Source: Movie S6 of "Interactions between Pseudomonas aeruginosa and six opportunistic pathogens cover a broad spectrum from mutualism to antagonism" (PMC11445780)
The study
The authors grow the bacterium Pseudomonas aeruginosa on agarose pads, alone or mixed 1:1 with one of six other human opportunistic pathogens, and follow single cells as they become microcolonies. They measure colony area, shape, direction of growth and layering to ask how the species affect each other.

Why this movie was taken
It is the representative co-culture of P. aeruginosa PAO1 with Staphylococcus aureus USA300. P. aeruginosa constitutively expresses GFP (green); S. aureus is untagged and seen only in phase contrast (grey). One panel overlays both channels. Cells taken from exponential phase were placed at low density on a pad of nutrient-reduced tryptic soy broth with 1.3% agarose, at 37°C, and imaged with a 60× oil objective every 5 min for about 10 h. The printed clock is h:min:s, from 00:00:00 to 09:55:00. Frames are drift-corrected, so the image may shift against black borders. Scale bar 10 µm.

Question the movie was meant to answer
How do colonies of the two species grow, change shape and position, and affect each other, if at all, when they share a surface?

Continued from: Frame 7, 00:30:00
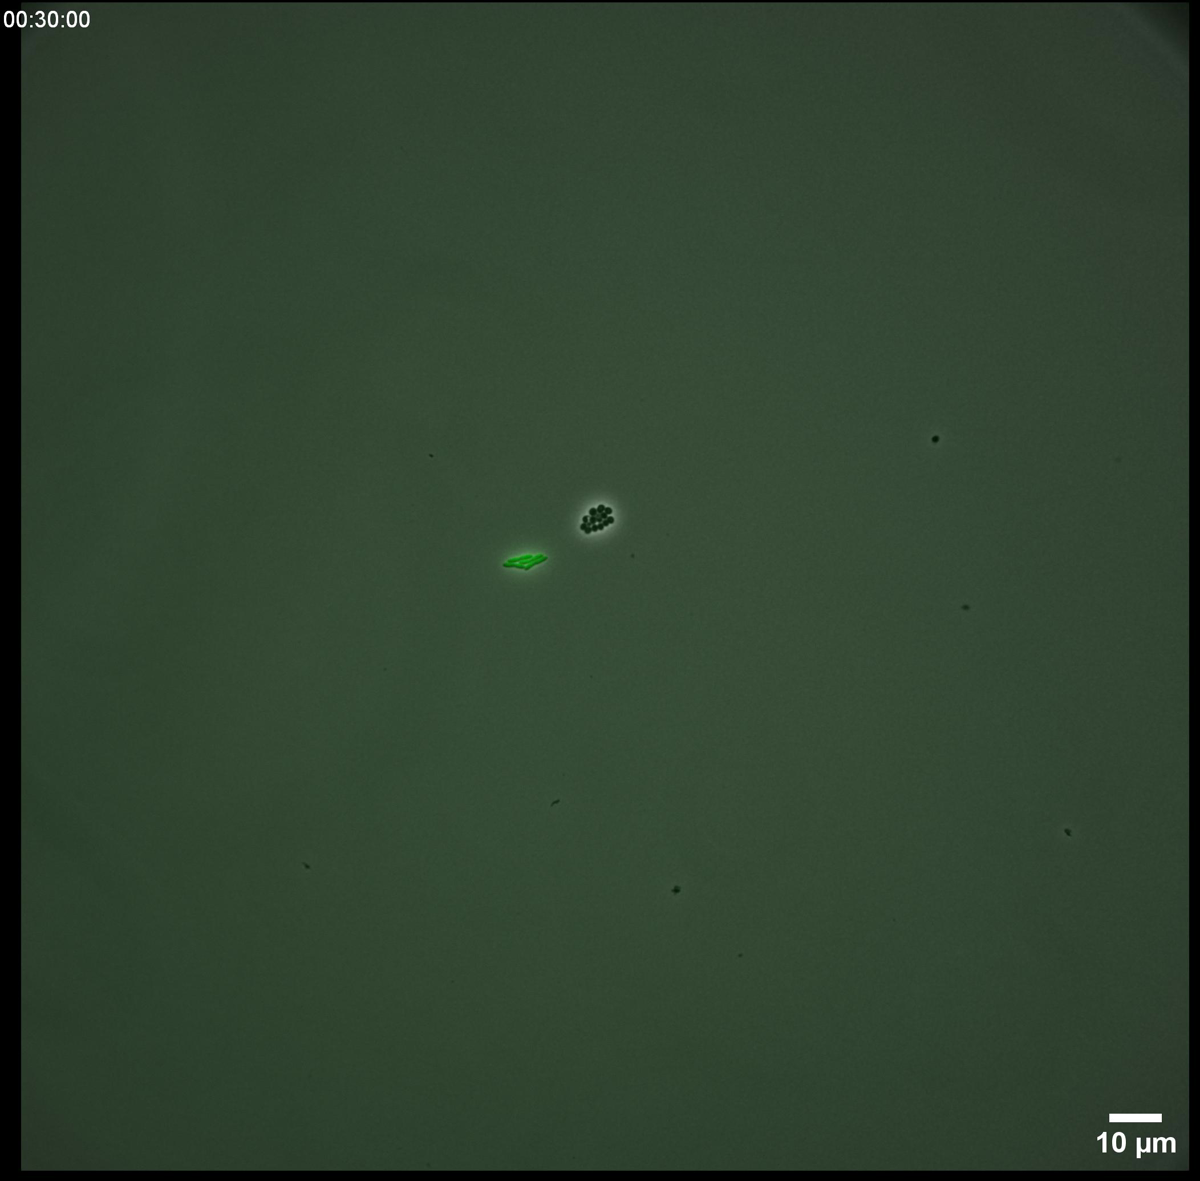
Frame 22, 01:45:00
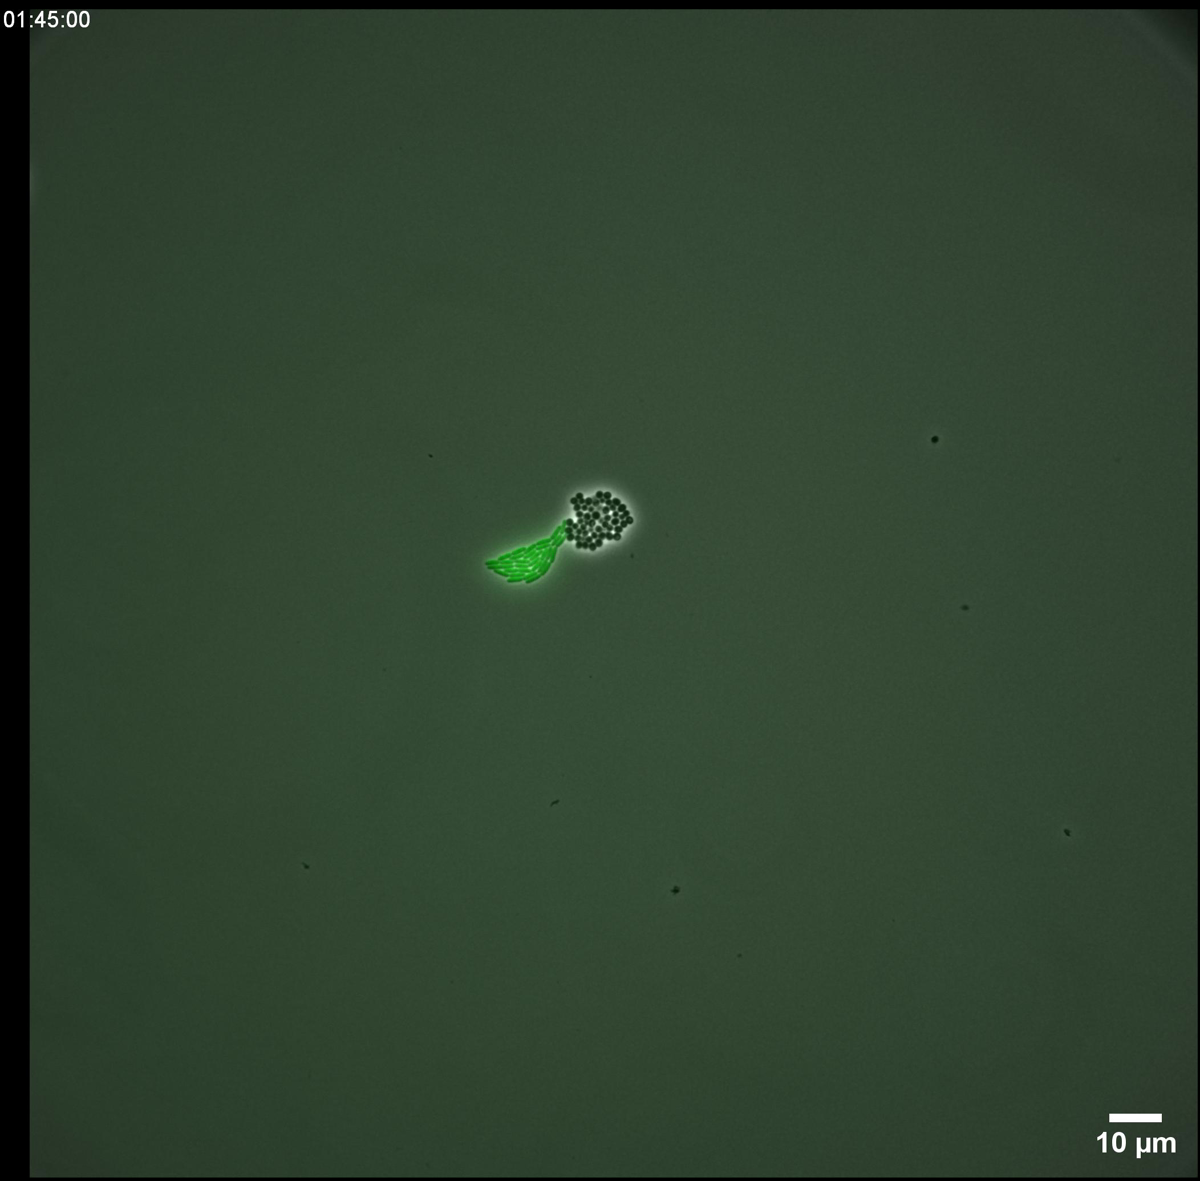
Both species have grown well since 30 minutes and have just met, mostly because P. aeruginosa extended towards its neighbour. Its raft covers roughly five times its earlier area, and the rods lie in aligned files as they elongate, divide and slide. The end facing S. aureus begins to bend towards the cocci at about an hour and then narrows into a neck a few rods wide; the gap shrinks slowly to about 6 µm by 01:20, closes over the next 20 minutes and is gone by 01:40. That end advanced about 7–8 µm, against 3–4 µm for the far end, while the main raft stayed in place.

The raft's area doubles about every half hour, so growth channelled along aligned files could supply most of this reach, and chance buckling could aim it. In other work, though, P. aeruginosa senses S. aureus secretions and biases pilus-driven twitching towards them, typically after single cells leave the raft (PMC6910820). No rod leaves the raft here; a directed response remains possible, but one colony cannot decide.

S. aureus has gone from about a dozen to roughly 55–60 cocci, about two doublings, in an open, rounded cluster about 12 µm across whose centre has not moved. The cocci at the contact point look intact, so neither diffusible factors nor first touch has visibly stopped growth or caused lysis.

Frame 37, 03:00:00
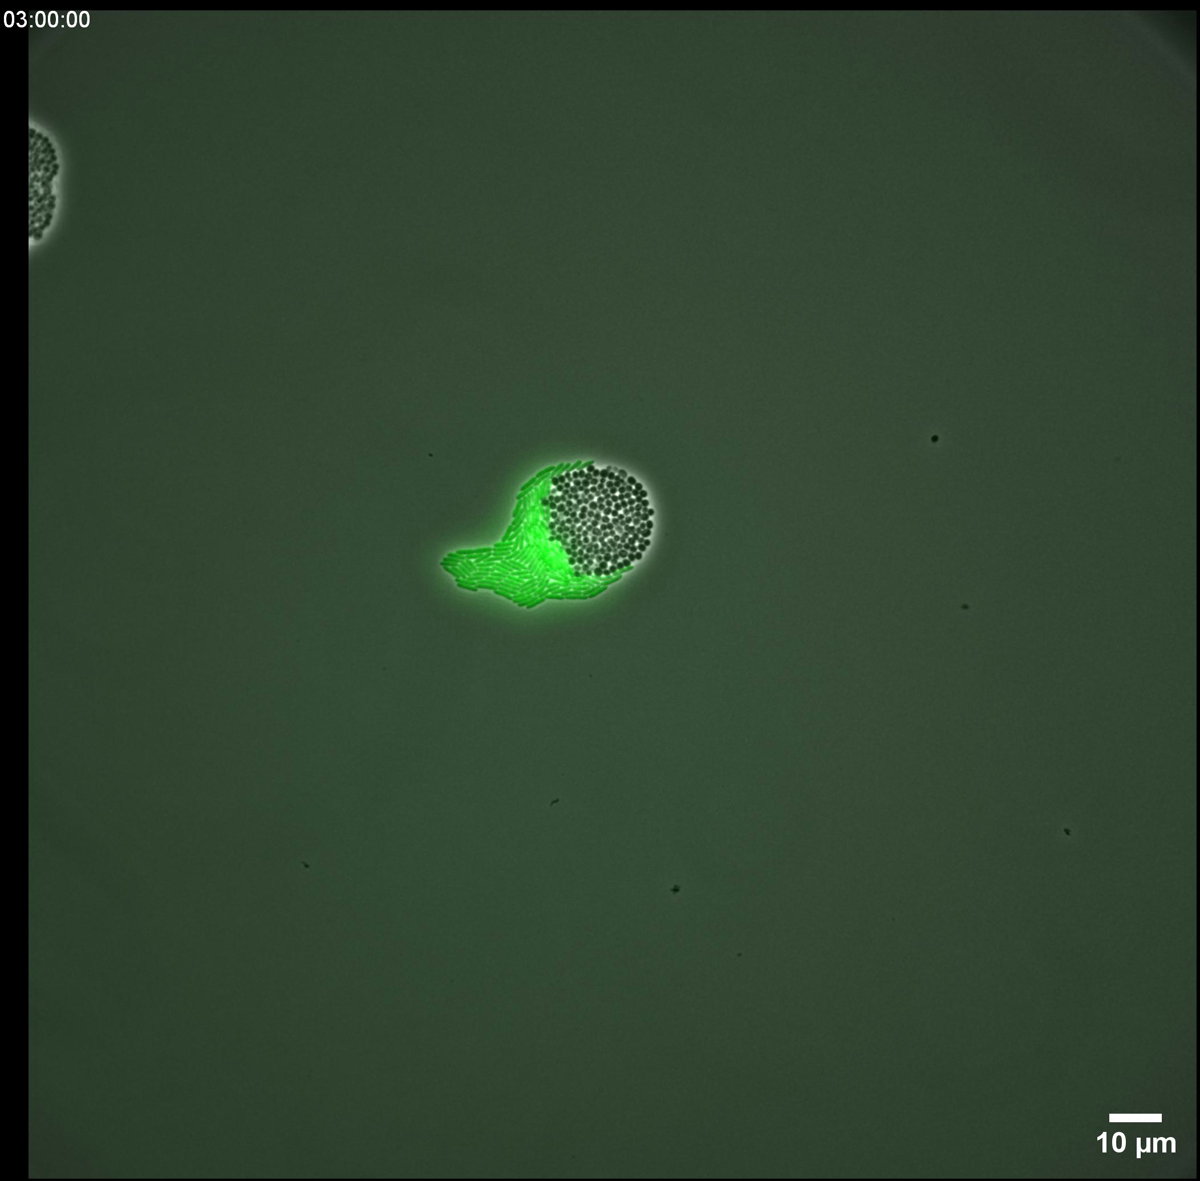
P. aeruginosa has turned a narrow contact into a broad embrace. Within five to ten minutes of first touch, single rods slide along one side of the S. aureus rim; others follow on the opposite side from about 2:15, and the wedge behind them fills with rods until the two arms line roughly half the perimeter. Growing rods that meet a cluster they cannot easily push through would be deflected this way, though adhesion or twitching could help. The far end also advanced about 8–9 µm, so growth pressure explains much of the spread.

S. aureus keeps dividing and widens from 12 to about 20 µm. Its free side advances 4–5 µm but its touching side only 1–2 µm, so its centre shifts about 1 µm away from P. aeruginosa, which must be pushing or restraining it. Both expand about three- to fivefold in area, P. aeruginosa faster.

From about 2:30, GFP is brighter and blurred beside the cocci. Since expression is constitutive, compressed rods are probably tilting or starting a second layer.

On the free rim, just ahead of one arm, one coccus swells and at 2:40 abruptly turns pale, beside a few other pale cocci. This looks like loss of cell contents, but the rods are not touching it, so its cause is unknown. Another colony of unlabelled cocci, probably S. aureus, is growing in from the field edge.

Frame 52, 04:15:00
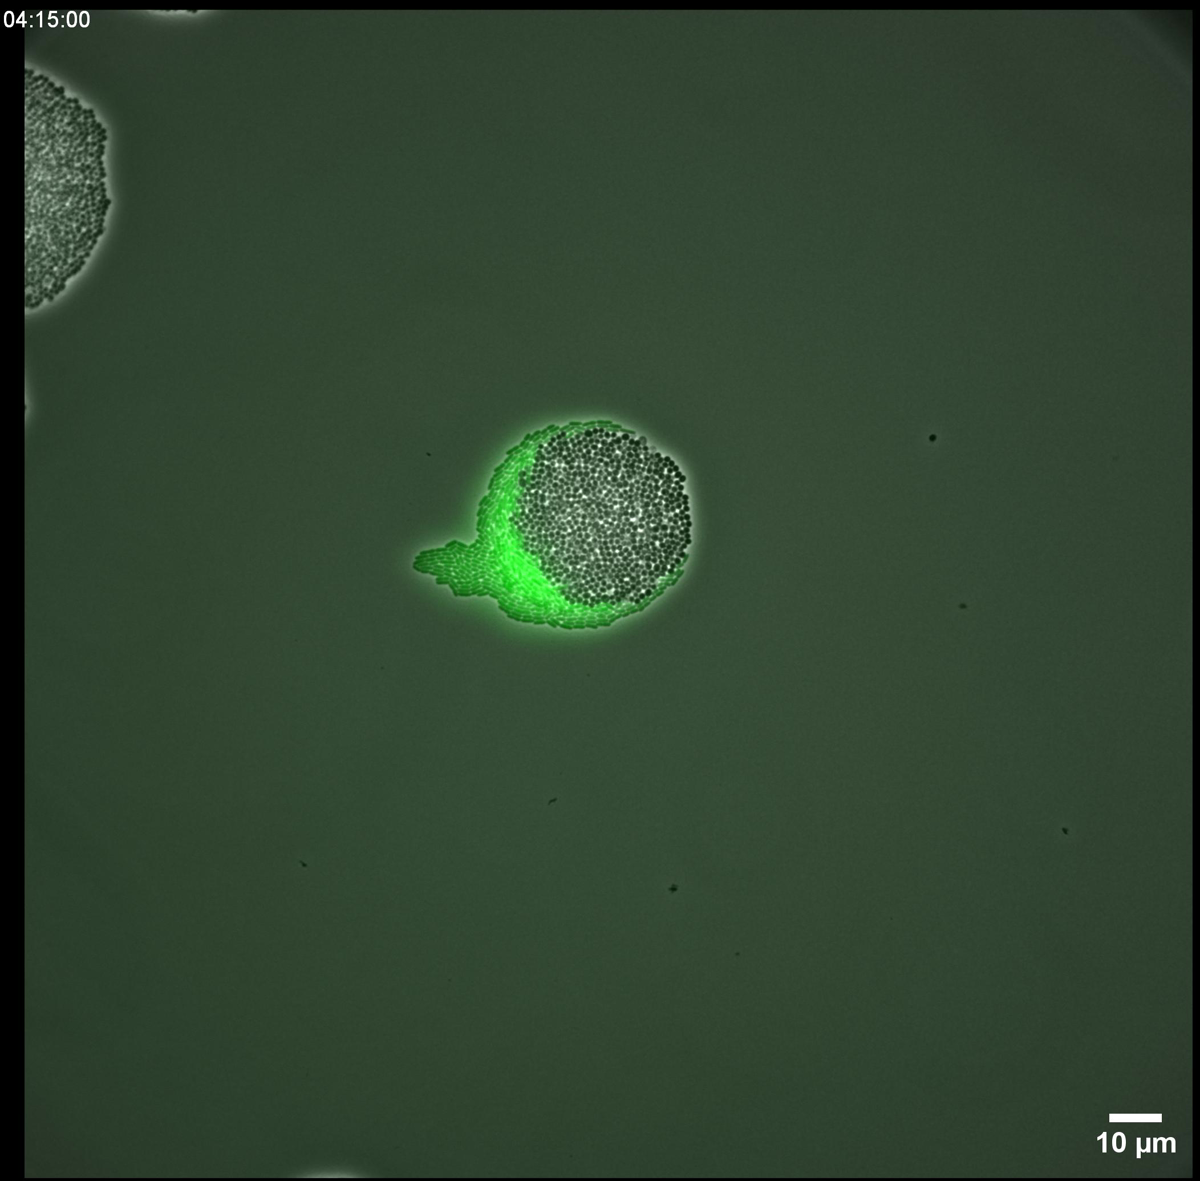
P. aeruginosa is being drawn out into a crescent around an S. aureus colony that keeps growing. Its rods now line nearly three-quarters of the cluster's rim, up from a little over half, mostly as thin arms lying along the edge that end in single file. Both arms lengthen gradually, as expected if rods grow and slide while the swelling cluster pushes them outward; twitching could contribute.

S. aureus widens from about 20 to 33 µm, roughly 2.5- to 2.8-fold in area. Its free side advances about 8 µm and its touching side 5–6 µm, so its centre shifts roughly another micrometre away from P. aeruginosa, which seems to resist it mechanically. A swollen pale coccus persists undivided on the free rim, but I see no lysis along the contact.

P. aeruginosa now gains footprint more slowly, about 1.5-fold, reversing the earlier ranking. The bright, blurred GFP along the contact zone persists, so rods are probably still stacked there, but it has not brightened, and GFP summed over the whole crescent stops rising after about 3:20 while the single-layered tail dims. Rods in the tail are also shorter, about 2 µm instead of nearly 3 µm. Together these suggest that P. aeruginosa growth itself is slowing, although bleaching, or low oxygen limiting GFP maturation, could also hold the signal down.

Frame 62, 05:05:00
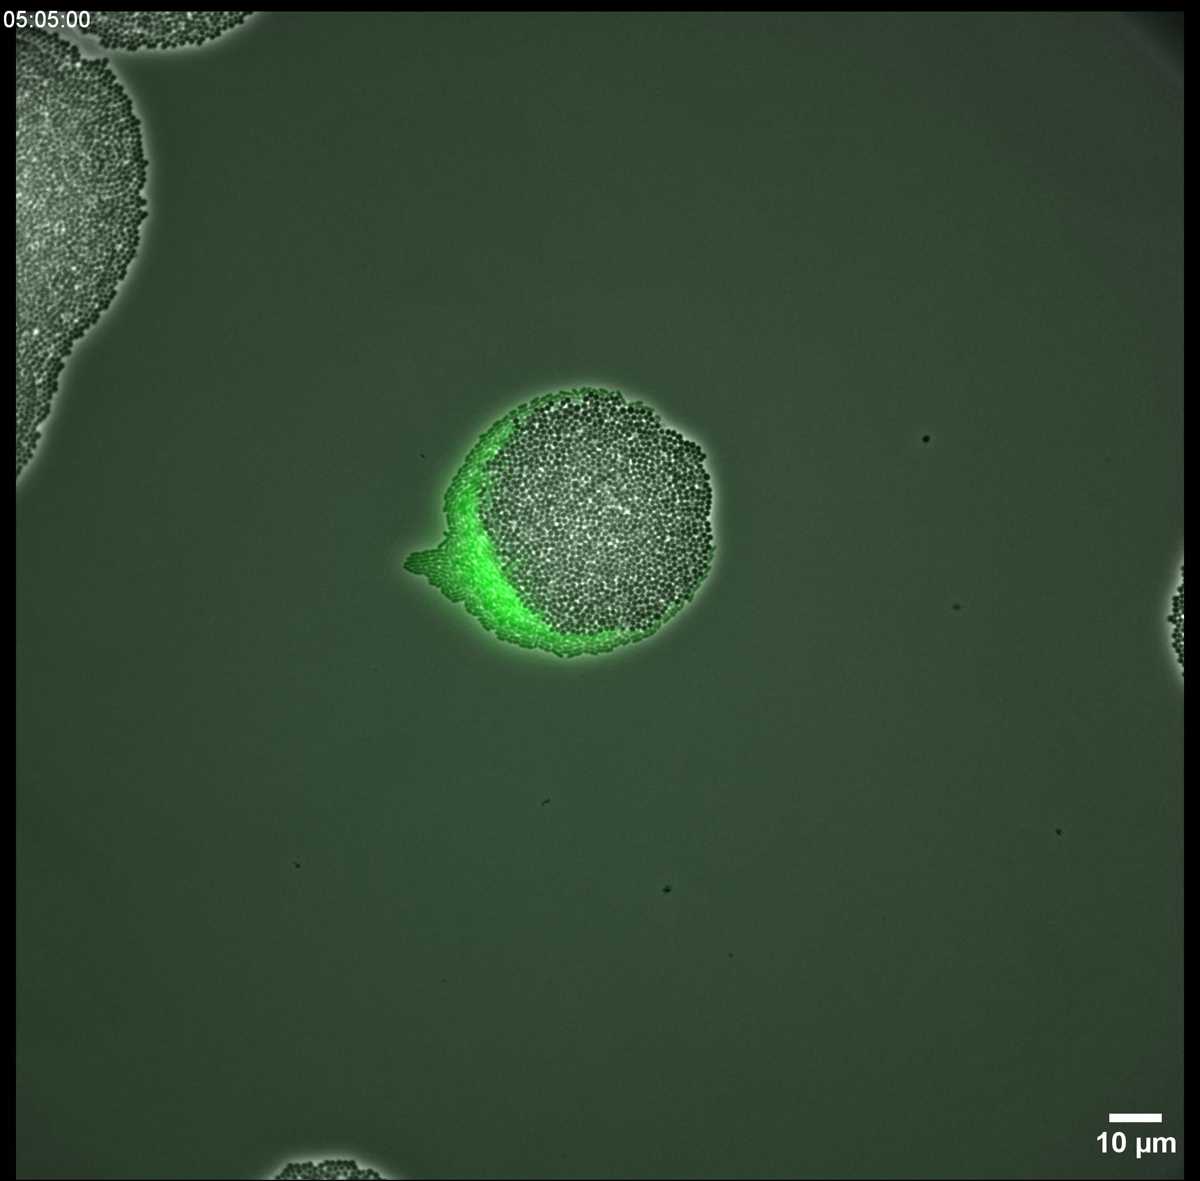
S. aureus is now the main driver of the shared shape, carrying its P. aeruginosa coat outward as it grows. The coccal cluster widens from about 34 to 45 µm, roughly 1.8-fold in area. The touching side advances about 5 µm and the free side 5–6 µm, so the coat now resists it little.

P. aeruginosa arms lengthen about as fast as the rim, as dim single-file rods at their ends, so coverage holds at roughly three-quarters instead of closing the ring. The footprint grows by only about a tenth and total GFP falls slightly, so rods are probably dividing more slowly rather than still piling up. The tail shortens from about 12 to 8 µm because the crescent spreads over its base; its tip barely moves.

The boundary is no longer perfectly clean: a few labelled rods now lie among the outermost cocci, a cell or two inside the contact line. Advancing cocci probably engulfed them, since whole rows of cocci push into the coat, but active invasion cannot be excluded.

Unlabelled colonies without P. aeruginosa contact, probably S. aureus, also expand, and two fuse near the field edge. The largest advances about 9 µm, roughly proportional to its greater size, so contact causes no obvious growth penalty.

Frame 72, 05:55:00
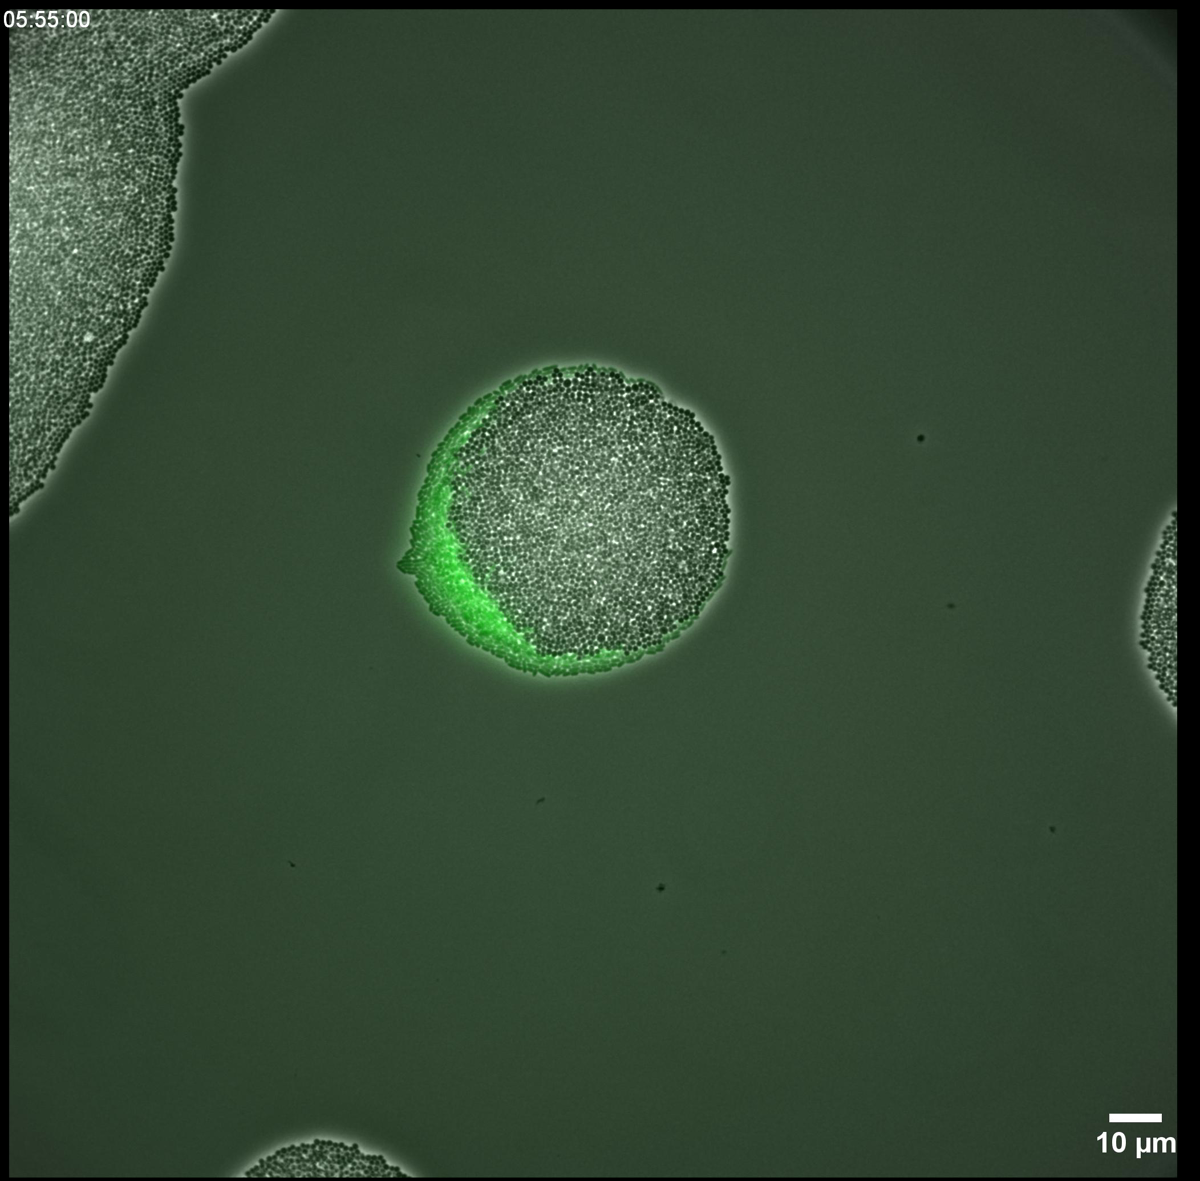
S. aureus still drives the shared expansion, but the cluster now spreads more slowly. It widens from about 45 to 53 µm, roughly 1.4-fold in area against 1.8-fold over the preceding 50 minutes. Nutrient depletion could slow division, or cocci may be stacking, since the core looks brighter and less sharply resolved. P. aeruginosa inhibition at the contact is not favoured: the S. aureus front beneath the coat and the free front each advance about 5 µm. I see no lysis.

P. aeruginosa rides outward as a crescent about 10 µm thick at its middle, tapering to single-file arms that together still line about three-quarters of the rim. Its arms lengthen just enough to match the perimeter, so the footprint gains about 1.1-fold. The tail shrinks from about 8 to 3–4 µm, while its tip stays fixed on the agarose: the advancing crescent absorbs it, so these rods are not retracting. A few rods remain lodged among the outermost cocci. GFP per area has dimmed by about a quarter, which gives no fresh evidence of stacking and fits slowing synthesis, low oxygen or bleaching.

